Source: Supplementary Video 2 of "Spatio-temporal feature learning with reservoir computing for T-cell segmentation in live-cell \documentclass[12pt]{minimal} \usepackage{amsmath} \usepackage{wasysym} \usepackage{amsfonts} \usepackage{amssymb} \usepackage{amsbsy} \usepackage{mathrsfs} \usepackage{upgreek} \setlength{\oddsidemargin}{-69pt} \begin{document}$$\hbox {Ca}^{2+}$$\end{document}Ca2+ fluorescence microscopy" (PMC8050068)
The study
The authors image calcium in living Jurkat T cells (a human T-cell line), activated with beads coated with anti-CD3 antibody, and test reservoir computing, a type of recurrent neural network, for outlining cells and telling them from beads.

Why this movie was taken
It illustrates segmentation from one emission wavelength. Cells were loaded with Fluo-4 and Fura Red; only Fluo-4 (brighter when calcium rises) is used here. Beads were added several seconds into imaging and can also appear in this channel. Left: Fluo-4 image in grey. Middle, "Ground truth": semi-manual reference labels, T cells white, beads grey, background black. Right, "Prediction": the model's labels (encoding scheme 2). Its colours are not explained; red, blue and green probably stand for background, T cell and bead. Printed clock 0.65 to 150 s, about 0.65 s per frame (original acquisition 40 Hz). No scale bar; original pixels 368 nm.

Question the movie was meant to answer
How do the cells and beads change in position, shape and Fluo-4 brightness over time, and how do the predicted labels compare with the reference labels in each frame?

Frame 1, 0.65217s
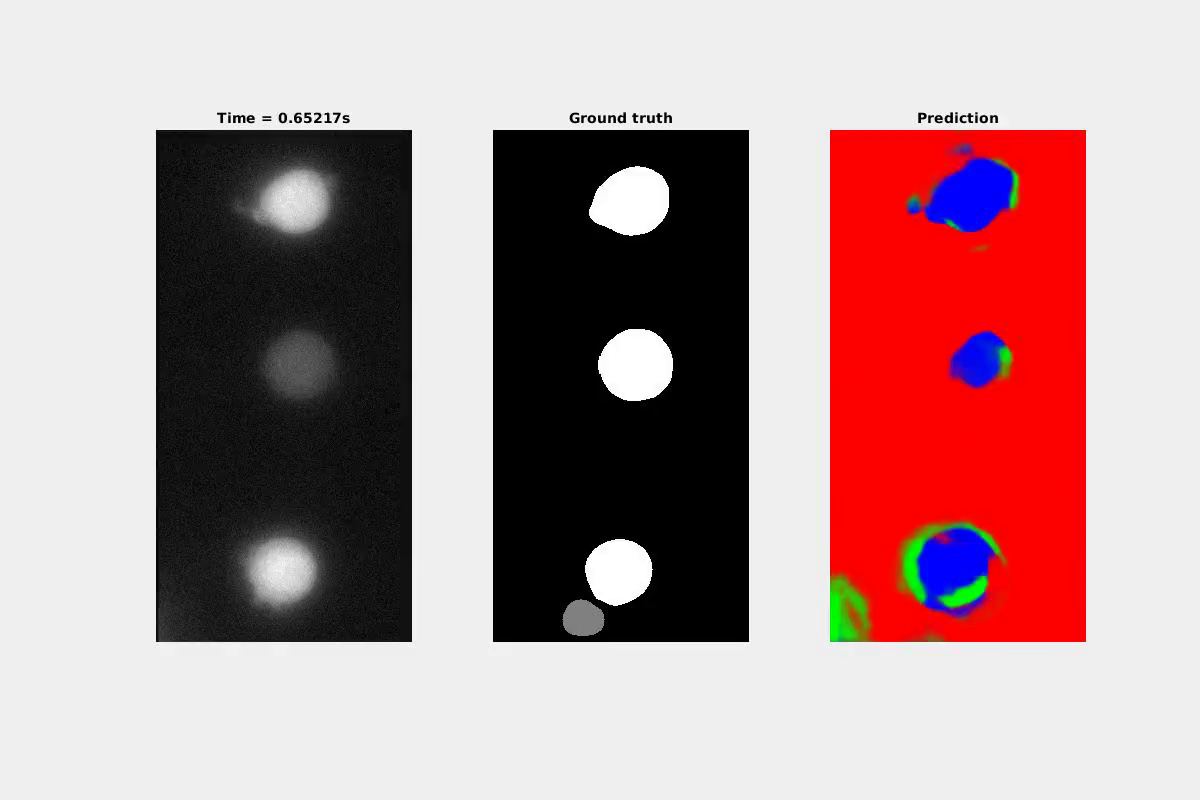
Three Jurkat T cells are being filmed before or around the arrival of anti-CD3 beads, which stand in for an antigen-presenting cell. In T cells generally, anti-CD3 clusters the receptor complex, and Lck and ZAP-70 then signal through LAT to PLCγ1. The IP3 this produces releases calcium from the ER, and the emptied ER makes STIM proteins open ORAI channels in the plasma membrane, sustaining the rise. The experiment asks whether bead contact triggers such a rise, and whether a network can tell cells from beads using Fluo-4 alone.

The cells are rounded and well separated, and the uppermost carries a short protrusion, probably a membrane extension. The upper and lower cells are already much brighter than the middle one. That could mean higher resting calcium or earlier activation, but unequal dye loading is just as plausible, because Fluo-4 alone gives no ratio to correct for it. Changes within each cell will be more informative.

The reference puts a bead against the lower cell, yet Fluo-4 shows no distinct bead there, so contact is unproven. The model recovers three cells but shrinks the dim one, assigns probable bead label to cell rims, and misses the reference bead, marking a faint haze near the corner instead.

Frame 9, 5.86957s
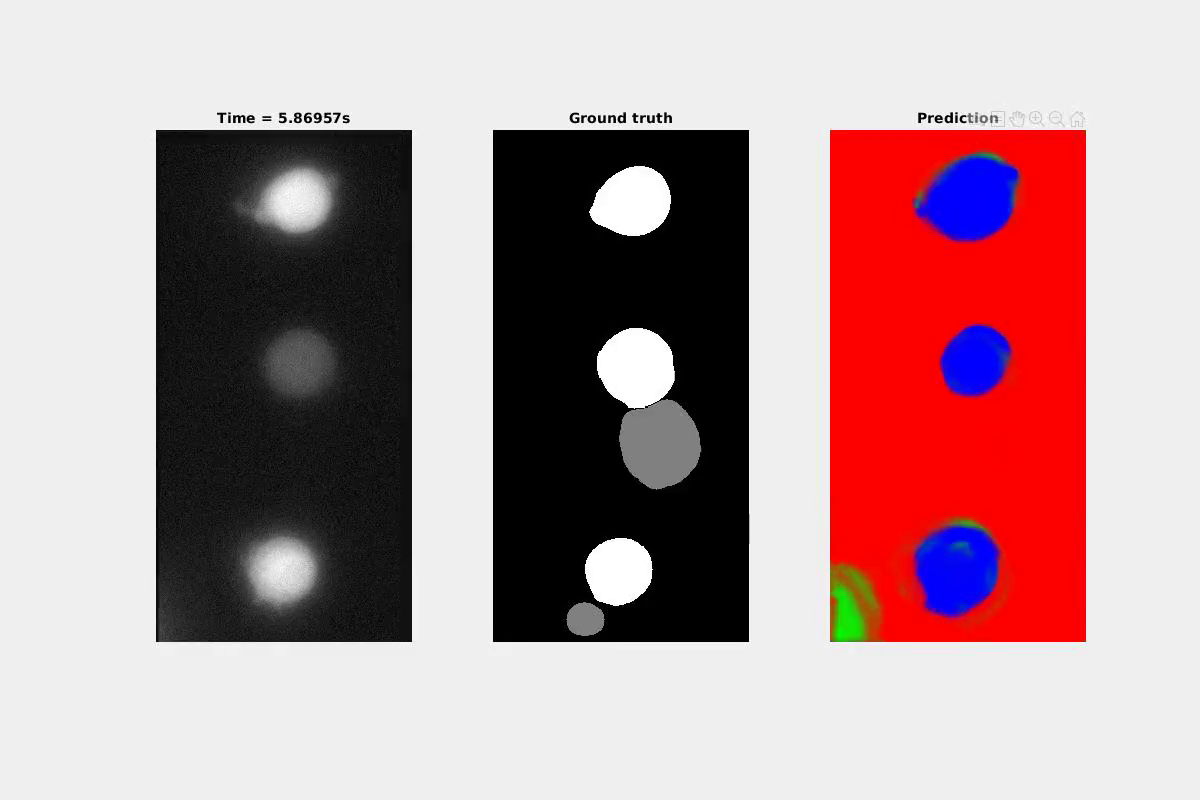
The three T cells hold steady calcium over these five seconds: Fluo-4 stays bright in the upper and lower cells and dim in the middle one, with no clear flash. The cells neither crawl nor spread, and the upper cell keeps its protrusion.

The reference now places a bead larger than a cell against the middle cell, but Fluo-4 shows nothing there. It may be a dim or out-of-focus bead or clump marked with other information, or a labelling error. Even if contact is real, silence is expected so soon, because in T cells generally receptor signalling, IP3 production and ER release take seconds to tens of seconds.

The model's cells become more uniform, probably as its recurrent memory accumulates frames, though it misses both beads in the current reference. Its persistent corner call now looks less like a plain error, since the reference briefly marked a bead there too; the haze may be an out-of-focus bead.

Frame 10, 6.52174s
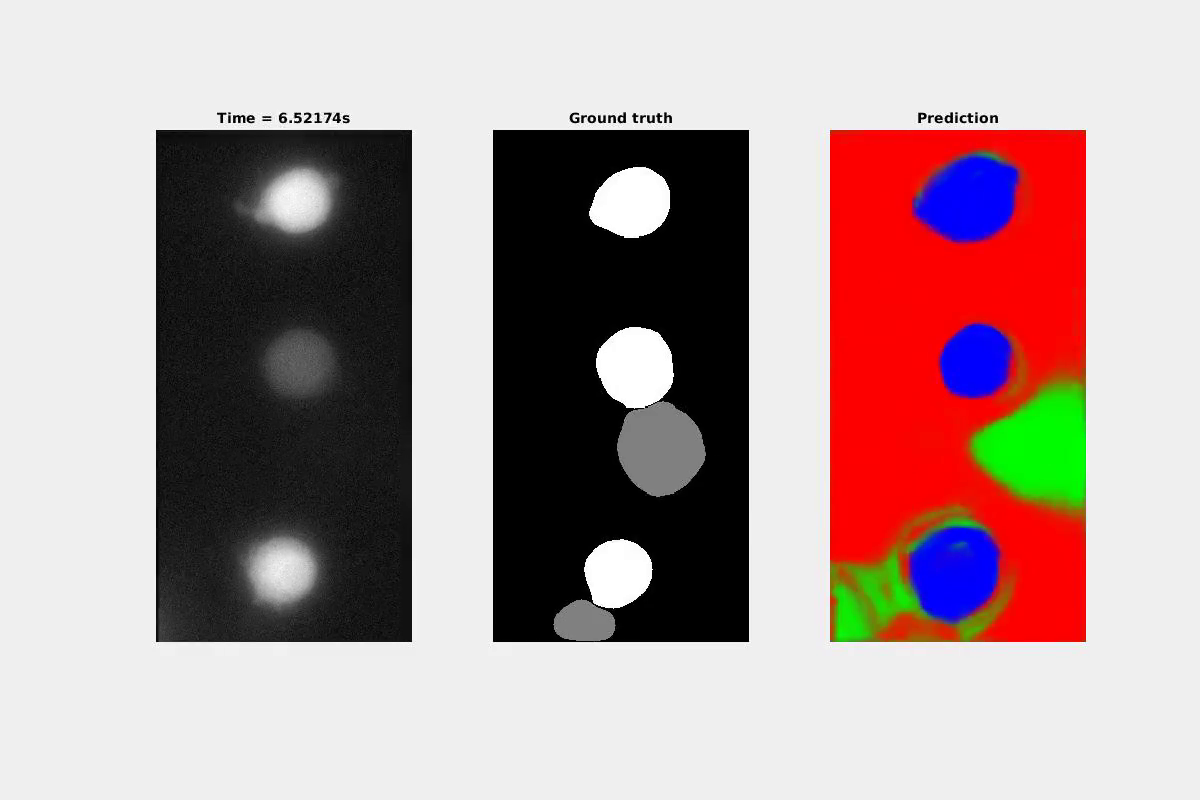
The three T cells still show no calcium response: over this 0.65 s Fluo-4 stays bright in the upper and lower cells and dim in the middle one, and none moves or changes shape. What changes is probably their surroundings, as beads drift or settle toward the cells. The model abruptly labels a broad probable bead region beside and below the middle cell, overlapping much of the large reference bead. Because the model sees only Fluo-4, it is probably responding to weak, diffuse out-of-focus light that is barely visible here, so my earlier suggestion of a labelling error now looks less likely.

Its corner call also spreads toward the lower cell, where the reference bead has widened, though the two match poorly. Solid beads do not grow, so the enlarging masks more likely reflect defocus, clumping or redrawing. Touching masks still do not prove receptor engagement, and the middle cell's silence cannot settle it this early.

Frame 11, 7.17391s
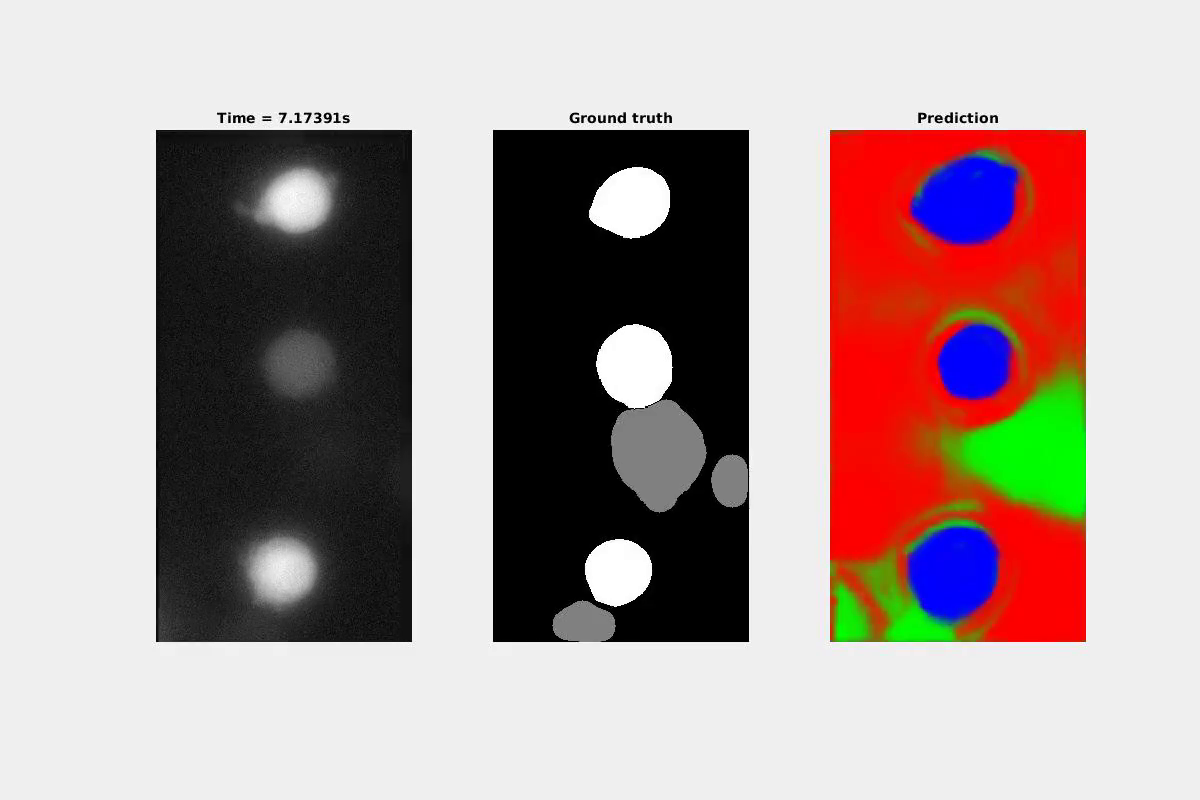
The three T cells remain at their earlier calcium levels, with no Fluo-4 rise or change in shape, while bead material seems to be gathering around them. A very faint haze now shows below the middle cell and at the nearby edge of the field, where the reference adds a second, smaller bead. This supports out-of-focus beads sinking toward the cells, probably passively. The large reference bead has also become lobed, which fits a loose clump or several overlapping defocused beads better than one solid sphere.

The model had already assigned bead label out to that edge one frame earlier, but it merges the two reference beads into one wedge and misses part of the larger. Beneath the lower cell it now marks a patch that largely matches the reference bead, a clear improvement. Unmatched arcs around the cells probably reflect their glow. If the beads are still above focus, T-cell receptor engagement may not have begun, so the cells' silence is unsurprising.

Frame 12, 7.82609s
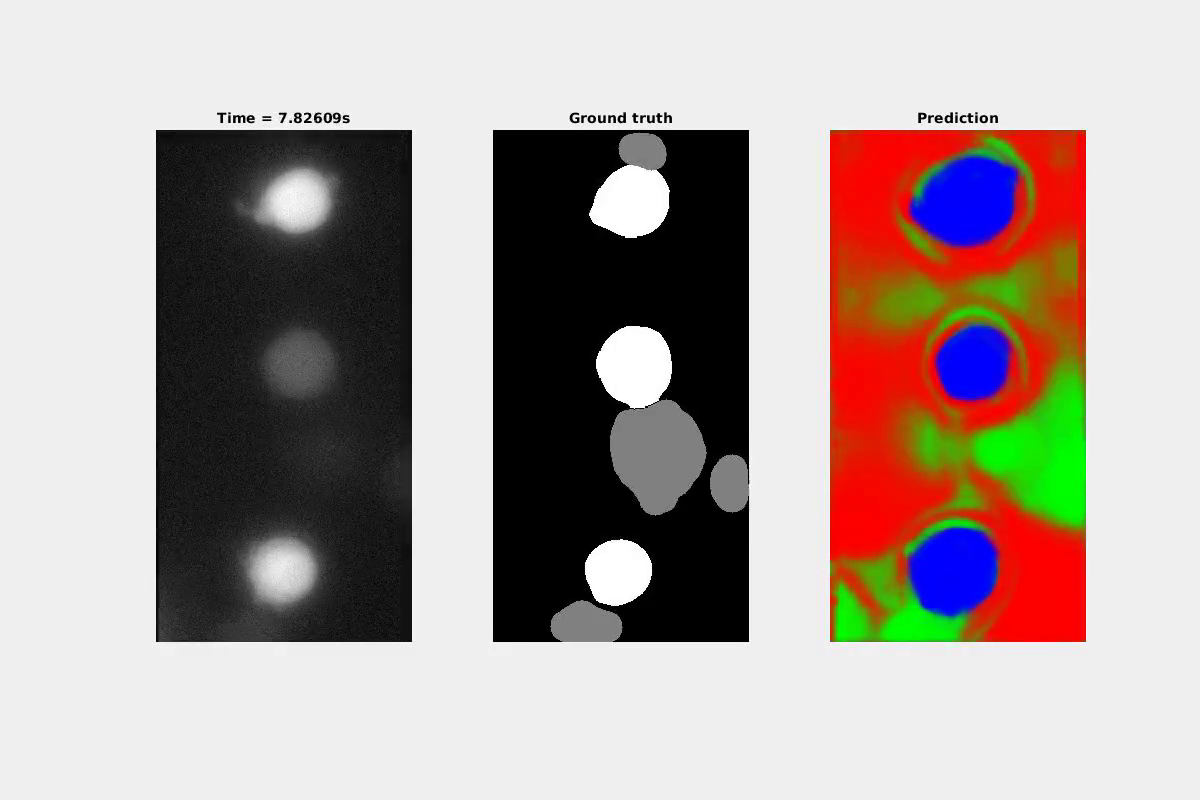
The three T cells still show no calcium response, as Fluo-4 and cell shape are unchanged, while beads probably continue to sink toward them. The haze below the middle cell and at the nearby edge is slightly stronger, and a faint patch now shows under the lower cell, where the reference already had a bead. Light gathering while the cells stay steady fits beads nearing focus better than any cell activity.

The reference adds a bead touching the upper cell, opposite the middle cell, so all three cells now have a bead mask against them. Fluo-4 shows no distinct object there, so receptor engagement remains unproven.

The model misses this new bead apart from a stronger rim arc, but extends weak bead label further into the large clump. It also puts weak, mixed label between the upper and middle cells, where the reference has none; a slight rise in diffuse background as beads arrive could explain this, though it may simply be uncertainty.

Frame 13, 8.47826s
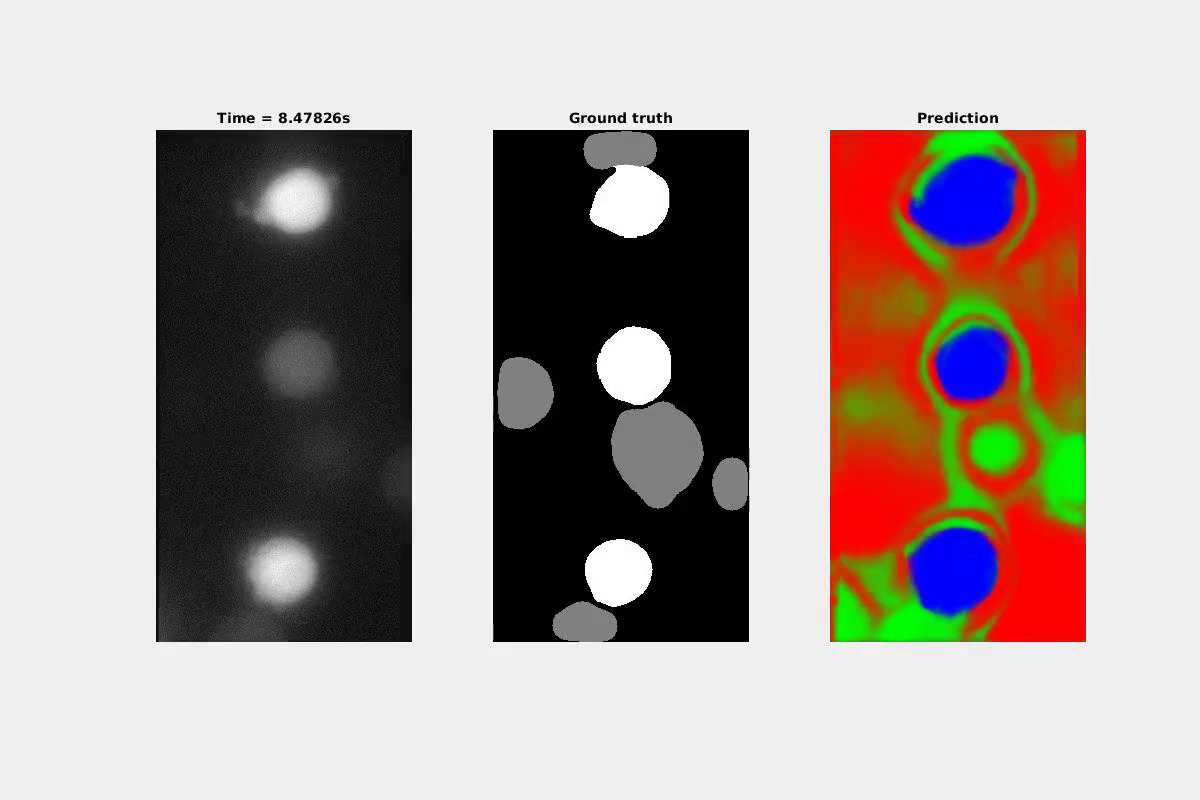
The three T cells remain without a calcium response: Fluo-4 brightness and outline hold in each, so any bead contact so far has not produced a detectable rise. The beads probably keep sinking toward them, since the haze below the middle cell is gathering into a faint round spot and the patches at the nearby edge and under the lower cell are slightly clearer. That spot is smaller than the large reference mask, which weakens my clump reading; one defocused bead in a generous outline is now equally plausible.

The reference widens the bead mask against the upper cell and adds one beside the middle cell, not touching it; Fluo-4 shows neither distinctly. The model now separates the spot from the edge bead, which it had merged, and marks bead beyond the upper cell, near the reference. It gives the newest bead only a weak smear, and its strands linking the middle and lower cells have no reference counterpart.

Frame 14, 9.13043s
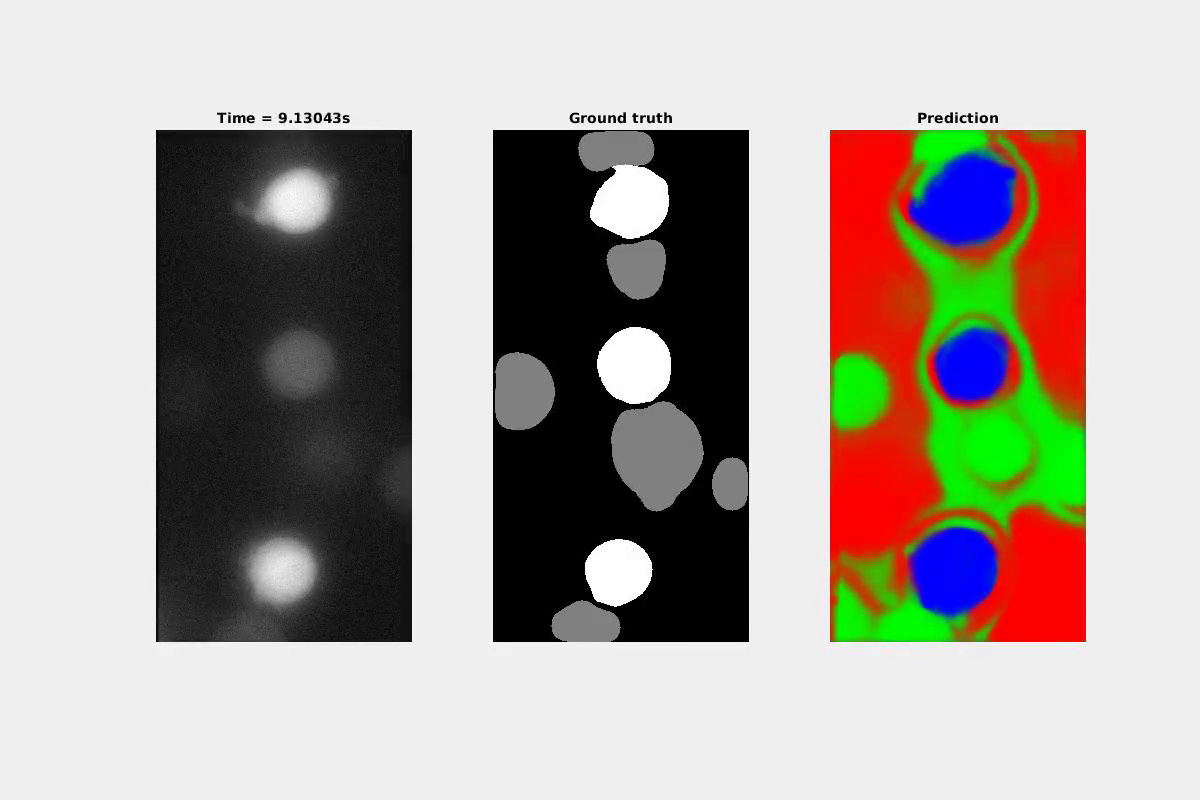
The three T cells still show no calcium response: Fluo-4 brightness and outline hold in all three, and the upper cell keeps its protrusion. The beads probably continue to settle around them, since a very faint haze now appears beside the middle cell, where the reference already had a separate bead. The reference also adds a bead between the upper and middle cells, almost against the upper one, but Fluo-4 shows nothing distinct there. Receptor engagement therefore remains unproven.

The model turns its smear beside the middle cell into a compact bead close to the reference. It also fills the gap between the upper and middle cells, so its weak label there at 7.8 s may have been early detection rather than mere uncertainty. It now covers more of the large reference bead, but joins it to the edge bead and to the gap above in one continuous sheet. Accumulated frames probably help it find dim beads, while overlapping blur and cell glow hide their borders.

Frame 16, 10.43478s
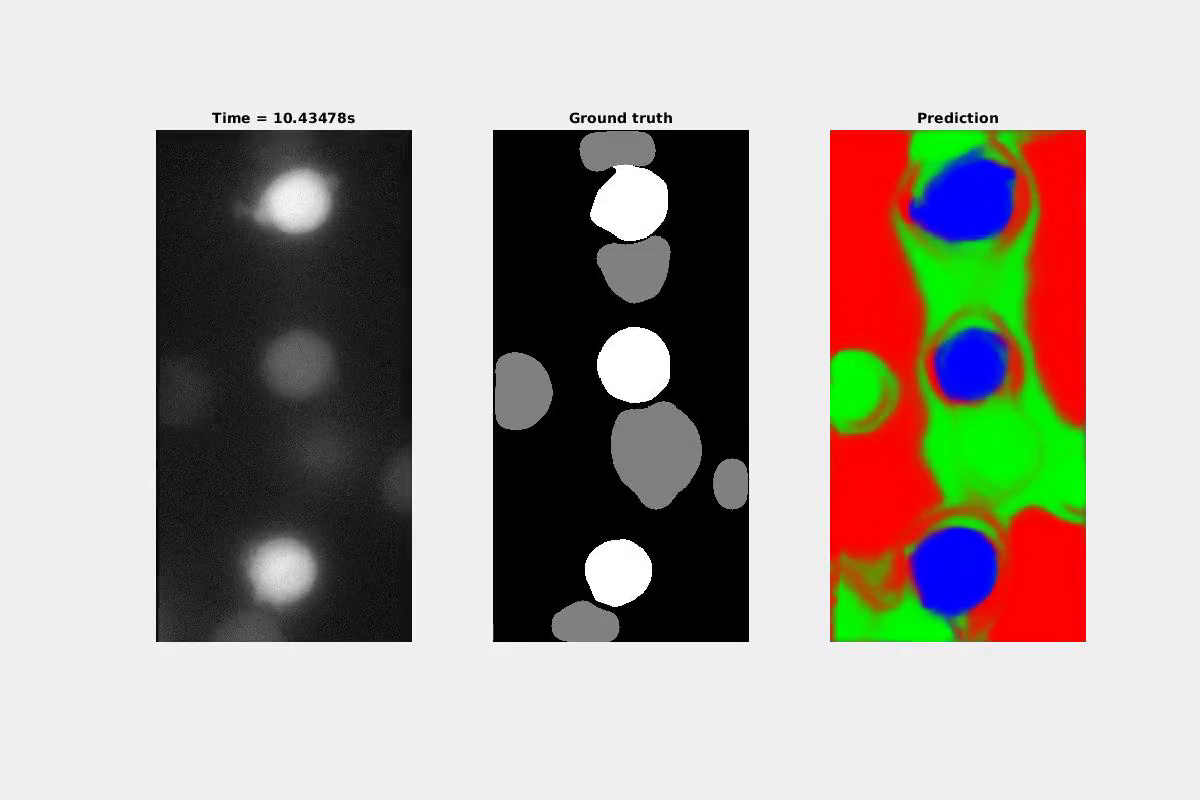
The middle T cell shows no calcium response beyond the added glow of nearby beads, but the lower cell has begun to dim, by about 4% since 5.9 s. Calcium leaving an already raised level, dye loss or bleaching could all start this way.

Beads keep brightening around the cells. The bead beside the middle cell is now a dim disc separated from it, the edge bead is brighter, and a faint glow beyond the upper cell gives the reference bead there its first weak support. The bead beside the middle cell already has edges about as sharp as that cell's, so it probably lies near the same focal level; only the spot below the middle cell is broad and clearly out of focus. Brightening without sharpening is not what sinking alone would produce. Receptor engagement remains unproven.

The reference widens the bead almost touching the upper cell, though Fluo-4 shows only diffuse light there, so this need not mean closer contact. The model widens its label in that gap too and clears faint uncertainty nearby. But the border it had drawn around the spot below the middle cell fades, merging that bead further into the continuous sheet: it detects bead light more confidently without resolving individual beads.

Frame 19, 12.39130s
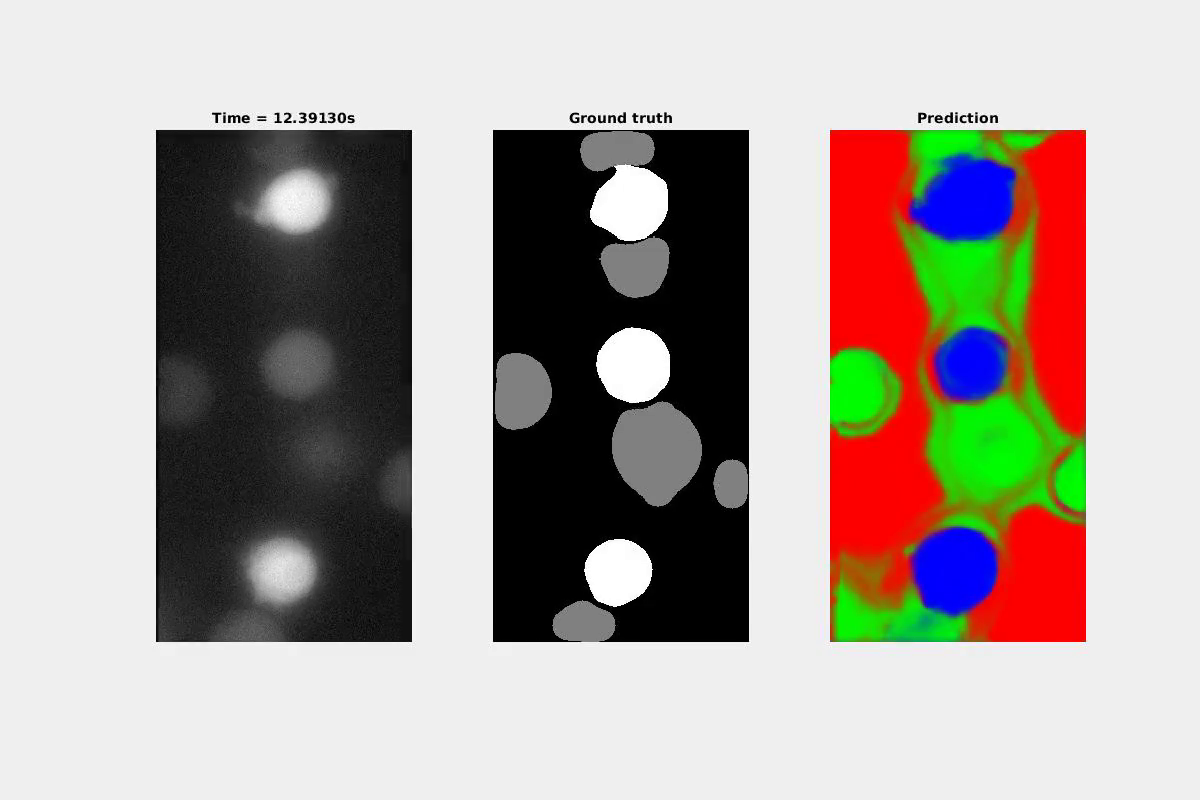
The lower T cell continues to lose Fluo-4 signal, about 8% above background since 5.9 s, while the middle cell shows no clear rise beyond the bead glow around it. Calcium falling from a raised level is possible, but dye loss or bleaching is not excluded. The upper cell looks steady and keeps its protrusion, but the display seems scaled to this brightest cell, so its steadiness says little about its calcium.

The beads keep brightening in place. Those beside the middle cell and at the nearby edge are as sharply outlined as the middle cell and do not shrink, so they are probably already near the cells' level; the spot below the middle cell stays broad and defocused. None is shown to have engaged receptors.

The reference slightly trims the beads between the upper and middle cells and under the lower cell, consistent with redrawing.

The model now separates the edge bead with a distinct border, partly reversing the merging I described. But faint probable cell label enters the bead under the lower cell and the spot below the middle cell, while the middle cell's own label weakens slightly. Brightening beads probably approach this dim cell's brightness, so Fluo-4 alone separates them less surely.

